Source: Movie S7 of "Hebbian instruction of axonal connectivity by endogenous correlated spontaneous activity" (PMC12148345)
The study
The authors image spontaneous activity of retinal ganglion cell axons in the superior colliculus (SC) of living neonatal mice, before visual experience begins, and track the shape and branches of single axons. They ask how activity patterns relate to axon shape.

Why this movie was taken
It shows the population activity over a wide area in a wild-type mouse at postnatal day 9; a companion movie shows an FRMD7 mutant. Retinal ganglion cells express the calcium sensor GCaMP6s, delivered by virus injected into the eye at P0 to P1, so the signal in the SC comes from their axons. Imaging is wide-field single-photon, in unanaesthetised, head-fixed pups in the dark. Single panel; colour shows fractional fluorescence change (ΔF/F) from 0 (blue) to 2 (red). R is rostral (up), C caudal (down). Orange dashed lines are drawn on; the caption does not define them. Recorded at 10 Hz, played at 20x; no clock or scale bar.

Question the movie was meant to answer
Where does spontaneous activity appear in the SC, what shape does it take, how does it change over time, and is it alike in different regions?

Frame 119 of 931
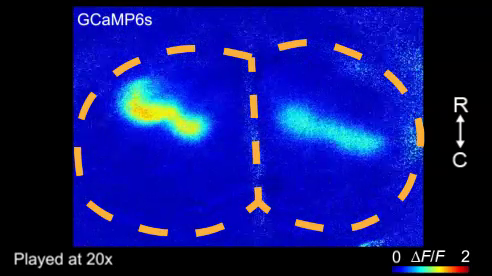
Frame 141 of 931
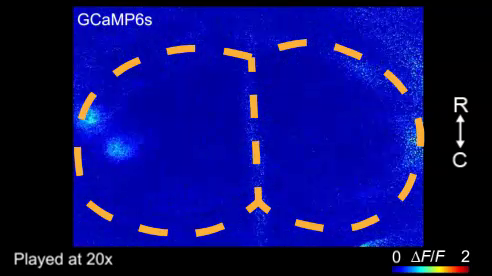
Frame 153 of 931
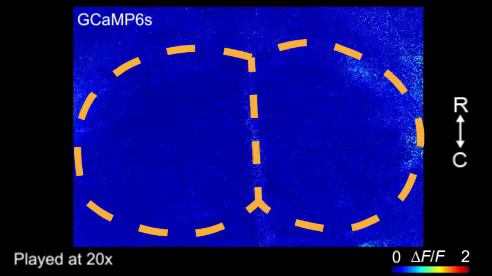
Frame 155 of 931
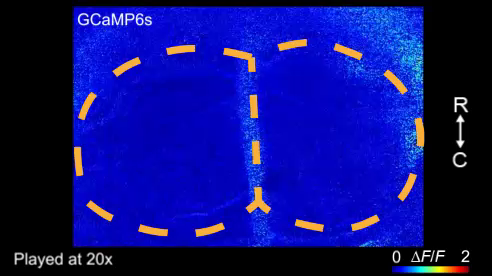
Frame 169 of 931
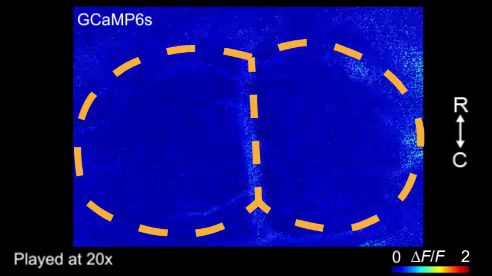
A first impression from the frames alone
Near-simultaneous rostral onsets on both sides, which ipsilateral axons from one retina could partly explain. Frames 80 and 559 show active axons at the rostral border on both sides. My notes record a third near-matched start around 879-887. The notes considered coupling between the eyes or shared brain state. A third possibility is established anatomy: a minority of ventrotemporal ganglion cells project to the same-side colliculus, mainly rostromedially. A wave starting in one temporal retina could therefore light axons in both colliculi at once and then continue in only one map. That would not explain the full sweeps on both sides at 107-119, and the right-side starts at 80 and 559 lie mid-border rather than at the corner. It could still inflate the apparent coincidence or explain brief rostromedial events that go nowhere.

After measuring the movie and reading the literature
Both eyes' waves sometimes start nearly together
In one newborn mouse, three waves began at the front edge of the left and right visual midbrain within about three seconds of each other, but five of the six then travelled on their own courses and five one-sided waves left no mark above noise on the other side, so one eye feeding both sides is unlikely to be the main cause.

Before the eyes open, waves of firing sweep each retina and appear as moving patches in the superior colliculus (SC). The first reader saw waves begin at the rostral border of both colliculi nearly together, and suggested that uncrossed axons from one retina might light both sides. Both eyes were labelled, so eye of origin cannot be read directly here.

The near-matched starts are real: three pairs, left 63 with right 71, 549 with 551, and 883 with 885. Matching frames to Fig. 3E gives about 0.42 s per frame, so gaps of about 3, 0.8 and 0.8 s. Only one of six starts lies at a rostromedial corner. Whether they exceed chance is unsettled. Three of four rostral starts pair within 8 frames, against 0.29 expected (p=0.012), but this subset was chosen after seeing it. With all large events only one of three windows passes, and none of three left rostral starts pairs in the FRMD7 movie.

The ipsilateral explanation fails as the main cause. Five of the six sides go on to travel, on separate courses. The sixth, a midline strip, outshines its partner when both are active, 1.30 against 0.53. In five of five rostral events confined to one side, the opposite SC stayed within quiet-frame noise. Two of these crossed the rostromedial corner: 0.274 against -0.007, and 0.231 against 0.003. A midline flash seemed to have a faint left partner, but that glow preceded it unchanged, 0.229 then 0.225.

The exclusion has limits. An added copy was detected at 15-20% strength but not at 5-10%. In the FRMD7 movie, left activity goes with a right-side rise of 0.005, about 2% (p=0.03), brightest beside the midline and absent in reverse. Scattered light or a tiny ipsilateral part would both fit. Ipsilateral terminals are sparse and 300-400 µm deep in older mice, so weak wide-field signal is expected; that link is inference.

What remains as the cause of the matched starts is weak inter-eye coordination, shared state, or chance, all untested. Movement precedes two of three pairs, without significance.

The passages and figure I read in the paper do not treat bilateral timing, and Fig. 3E shows only the right half of the first pair. The phenomenon is known: a review says Ackman et al. (2012) found the two eyes weakly more correlated than chance, with most waves independent. Ackman itself was not open. The small addition is a negative bound on ipsilateral signal in one mouse.

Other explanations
1. IPSILATERAL AXONS FROM ONE RETINA as main source of the pairs: about 4%. For: right anatomy. Against: 5 of 6 sides travel, equal brightness, 4 of 6 starts mid-border, 0 of 5 unilateral events echoed. As a small hidden part (<15%): about 30%; the S8 rise of 2% is compatible, not evidence of it.
2. CHANCE between independent retinas: about 40%. For: all-event test passes at one of three windows; 0 of 3 rostral starts pair in S8; 3 pairs only. Against: rostral p=0.012, but chosen after the fact.
3. SHARED STATE OR MOVEMENT: about 25%. For: movement before 2 of 3 pairs. Against: pair 3; excess p=0.09; not in S8.
4. DIRECT EYE-TO-EYE COUPLING: about 10-15%; untested here; inter-eye correlation is published.
5. MOVEMENT ARTEFACT making the signals: about 2%. It makes the midline and corner glow and blurs the first left onset, not the travelling waves.
6. BRIEF MIDLINE FLASH AS IPSILATERAL INPUT: about 5%. Right flash 191-199 reaches 1.24 with no left rostral wave. Its left-corner signal of 0.08, about a quarter of the right ROI, looked like an echo but was already there before the flash.

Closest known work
Nearest opened: PMC4960261 (Arroyo & Feller 2016, passages). It says Ackman 2012 found the two eyes' activity, imaged in SC terminals, more correlated than chance, but weakly, with most waves independent. Same: weak bilateral coincidence in SC. Differs: here one P9 mouse, rostral starts, and a bound on opposite-side echo.
PMC5073143 (passages): waves start rostromedially in SC and run caudolaterally, so a shared start zone is expected.
PMC3446960 (passages): ipsilateral terminals rostromedial, deep, offset caudolaterally; anatomy only.
PMC8213063 (passages): binocular mapping review; no wave-coincidence measurement found.
Not open: PMC3962269 Ackman 2012, PMC8841103 (22), PMC3957181 (31), PMC4258148 (32), PMC3267873 (33).
Left as new: only the negative bound (0 of 5 events, echo under ~15%). Ackman 2012 may already treat ipsilateral axons; I could not check.

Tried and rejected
Onset 879 as the third right rostral start: it is lateral. Left 177 / right 185 as a pair: one midline flash plus movement glow. The 0.08 left-corner signal in that flash as an echo: present before it. Left-right ROI correlations (0.11-0.44): cannot separate shared input from shared timing. Movement as trigger: p=0.09, absent in S8. S8 left-to-right rise as an echo: 0.005, peak at the midline edge, one direction only; kept as a limit. Searches for retino-retinal or bilateral-wave papers gave no open direct test.

